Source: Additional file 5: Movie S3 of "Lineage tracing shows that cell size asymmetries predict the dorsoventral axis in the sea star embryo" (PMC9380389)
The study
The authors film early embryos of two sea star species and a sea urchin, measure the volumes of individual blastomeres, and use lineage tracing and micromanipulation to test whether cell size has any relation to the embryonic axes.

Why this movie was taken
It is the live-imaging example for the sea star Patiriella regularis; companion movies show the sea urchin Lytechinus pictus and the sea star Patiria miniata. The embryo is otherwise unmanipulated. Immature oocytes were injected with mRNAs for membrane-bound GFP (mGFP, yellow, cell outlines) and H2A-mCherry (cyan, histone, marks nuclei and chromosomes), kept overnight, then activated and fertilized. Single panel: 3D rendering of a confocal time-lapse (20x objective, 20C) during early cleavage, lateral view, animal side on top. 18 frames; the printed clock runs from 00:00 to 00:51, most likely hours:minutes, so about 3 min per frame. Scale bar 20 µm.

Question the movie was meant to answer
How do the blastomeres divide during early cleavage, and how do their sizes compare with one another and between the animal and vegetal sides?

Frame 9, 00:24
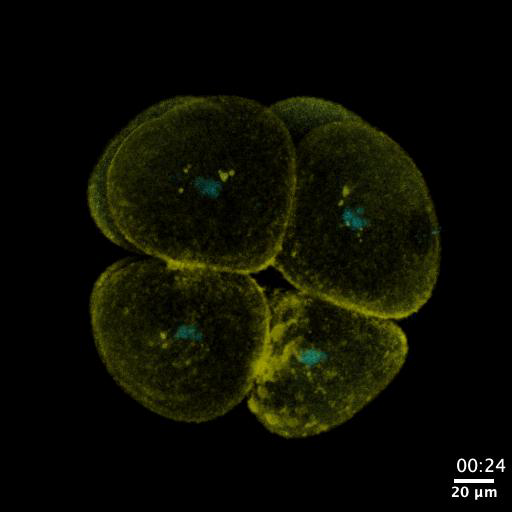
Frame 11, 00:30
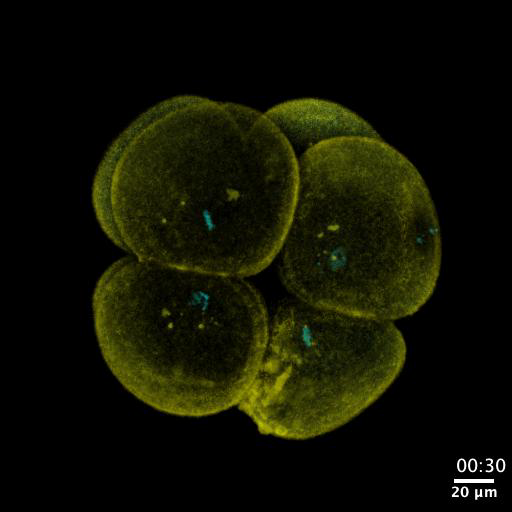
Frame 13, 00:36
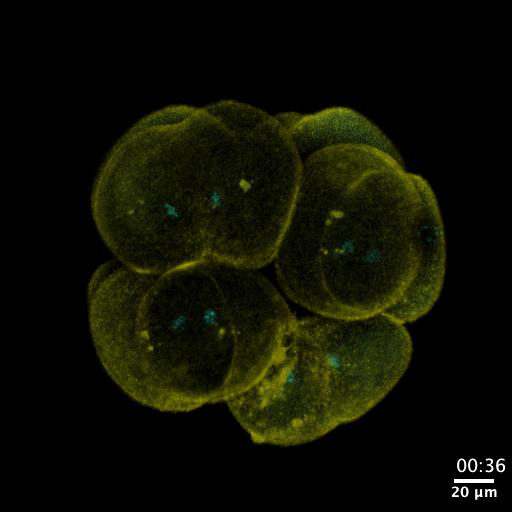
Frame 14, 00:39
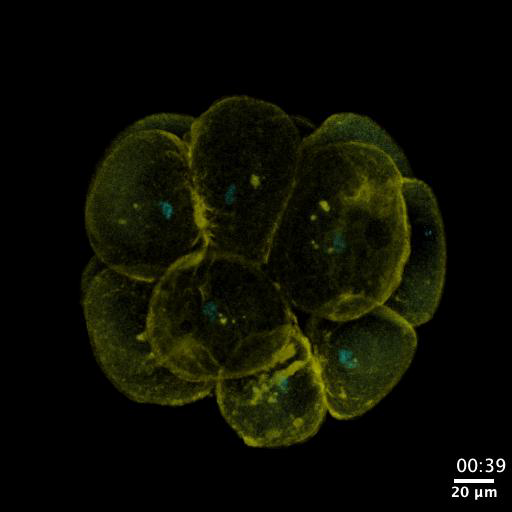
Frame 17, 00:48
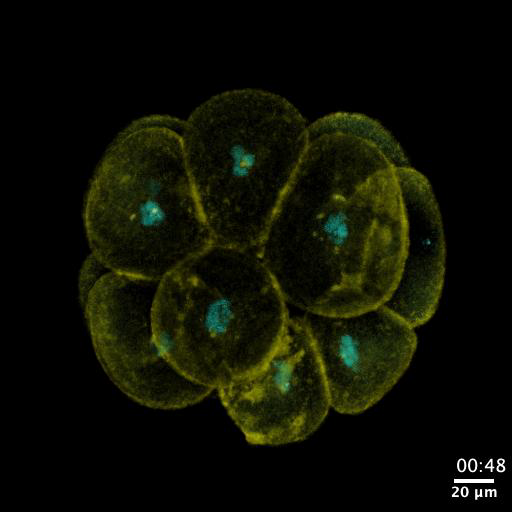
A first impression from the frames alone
Fourth-cleavage spindles may twist in opposite senses in the two tiers. Seen: the left animal and right vegetal cells divide side by side across the view (edge-on plates at frame 11). The right animal and left vegetal cells divide largely along the line of sight, with overlapping outlines at frame 13. Cells in the same column are third-cleavage sisters, yet they use crossed division planes. Simple meridional division with aligned tiers would give both members of a column the same orientation. Inference: if the front cells sit about 45 degrees either side of the viewing axis, both animal spindles are turned one way from the tangential direction and both vegetal spindles the opposite way. Daughters then interlock, and the near left vegetal daughter fills the central gap. The notes treat the tilt cell by cell and do not recognise this checkerboard. Causes could be a chiral cortical bias, contact-guided spindles or simple packing. With only four cells seen, chance is a real alternative.

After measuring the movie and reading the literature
Sea star sister cells divide at crossed angles
In one filmed sea star embryo, the four visible cells divided in an alternating pattern, so that each upper cell split at an angle to its sister below, but the movie cannot tell whether this is a real twist between the tiers or local packing.

The tests that would settle the twist, 3D spindle vectors in all eight cells of several embryos, cannot be run on one rendered view. What follows rests on four visible cells of one Patiriella regularis embryo.

When eight cells become sixteen, meridional division should make the two cells of a column split in parallel. Here they do not, in 2 of 2 visible columns. At metaphase the upper left and lower right cells show edge-on chromosome plates (aspect 2.6 and 2.2), the other two broad ones (1.35 and 1.2). In anaphase the first pair's chromatids lie 23-24 µm apart in projection, the second pair's 13-16 µm, and the second pair's daughters overlap along the line of sight. The observation is confirmed.

Its meaning is open. Front cells about 45 degrees off the viewing axis need turn only 10-19 degrees from tangential to give these values, assuming equal spindle lengths. With the likeliest depth order, the tiers turn in opposite senses in both columns, whatever length is assumed. But two columns agree by chance half the time, and close-ups do not resolve the depth order in two of the four cells. A lag of roughly one to three minutes in the broad-plate cells would also erase the twist, although their plates already differ at metaphase and their daughters are not behind in cleaving.

Random scatter alone is not a comfortable answer: it gives a diagonal this strong in only 2-9% of simulated embryos, though the pattern was chosen after it was seen. Cell shape helps in part: the most elongated cell divides along its long axis, but the upper right cell does not follow its outline.

In Patiria miniata sisters are also crossed, but not as a clean checkerboard. One column shares the sense, the other is nearly perpendicular and ambiguous, and one spindle tilts about 30 degrees vertically. In the sea urchin both animal spindles are mirror images, without a checkerboard; its micromere-forming cells make it a poor control.

I favour local shape and contacts plus scatter; a systematic counter-twist stays at about one in ten. Any cause is untested.

The paper shows this embryo and its mesh in Fig. 1A, without remark on division angles in the passages I read; Figs S1-S3 do not address them. The nearest paper I opened shows shape-guided, sometimes crossed sister spindles in ascidians. My searches found no report of this in sea stars, but older starfish embryology may be missed.

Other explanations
(a) Systematic counter-twist of the two tiers, chiral cause included: about 0.10. For: with the assumed depth signs, animal-minus-vegetal twist has the same sign in 2 of 2 columns (medians 21 and 36 deg), and this sign survives assumed spindle lengths of 48.5 to 100 px (29 to 8 deg left, 53 to 14 deg right); low scatter probabilities as above; the P. miniata right column agrees (37 deg). Against: two columns agree by chance 1 time in 2; depth sign in 2 of 4 cells is not resolved, and flipping either gives 76-77 deg with ambiguous sense; P. miniata left column ambiguous (about 75 deg).
(b) Contact-guided interlocking without handedness: about 0.17. For: near LV daughter lies under the junction of the animal cells. Against: seen clearly only after cytokinesis, when cells slide; untested.
(c) Timing lag of RA and LV, tilt or rendering: about 0.15. For: separation grows about 30 px per 3 min frame, and zero twist needs true lengths of about 34-42 px in LV and 26-31 in RA, i.e. a lag of very roughly 1-3 min; both are unresolved at frame 12; z scaling unknown. Against: plates already differ at frame 11, and RA and LV daughters are outlined at frame 13 while LA shows only a notch; stretch or tilt should not pick one diagonal.

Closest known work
Nearest opened: PMC5319837 (by keyword), ascidian: spindles follow the long axis of the apical surface; sister spindles give linear, T or parallel patterns. Same: sister spindles may be crossed, with shape as the guide. Differs: ascidian, later stages, no sea star tiers. PMC9380389 (source, by keyword): same embryo, volumes only. PMC9521734 (by keyword): same group's imaging and tracking of the same sea stars; no spindle twist in passages seen. PMC7864451 (by keyword): simulated packings depend on division axis and shell, only at 4 cells. PMC6706577 (by keyword): sea star divides symmetrically at 8-16 cells without cortical AGS, suggesting a different orientation mechanism; no azimuthal twist in passages seen. PMC2781390 (search result only): mouse 8-to-16 spindles without a predetermined pattern. Left as new: only the crossed fourth-cleavage orientation in one P. regularis embryo; any twist rule is untested.

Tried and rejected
Haze colour as depth proxy: near and far cells overlap, not used. Close-ups for depth order in LA and RV: inconclusive. Hand-drawn outline test of shape: agrees for RV and roughly LA, disagrees for RA, uninformative for LV. Late nuclear positions in P. miniata as spindle vectors: rejected, cells separate after cytokinesis; the far chromatids of its upper right cell are not detected. Pure random scatter as sole cause: weakened by the simulation, which assumes ideal 45-degree columns and 15 deg vertical scatter. Polar body: cyan specks lie on the right flank of the upper right cell, not on top; identity unproven, so I kept the authors' axis, supported by the horizontal third cleavage.

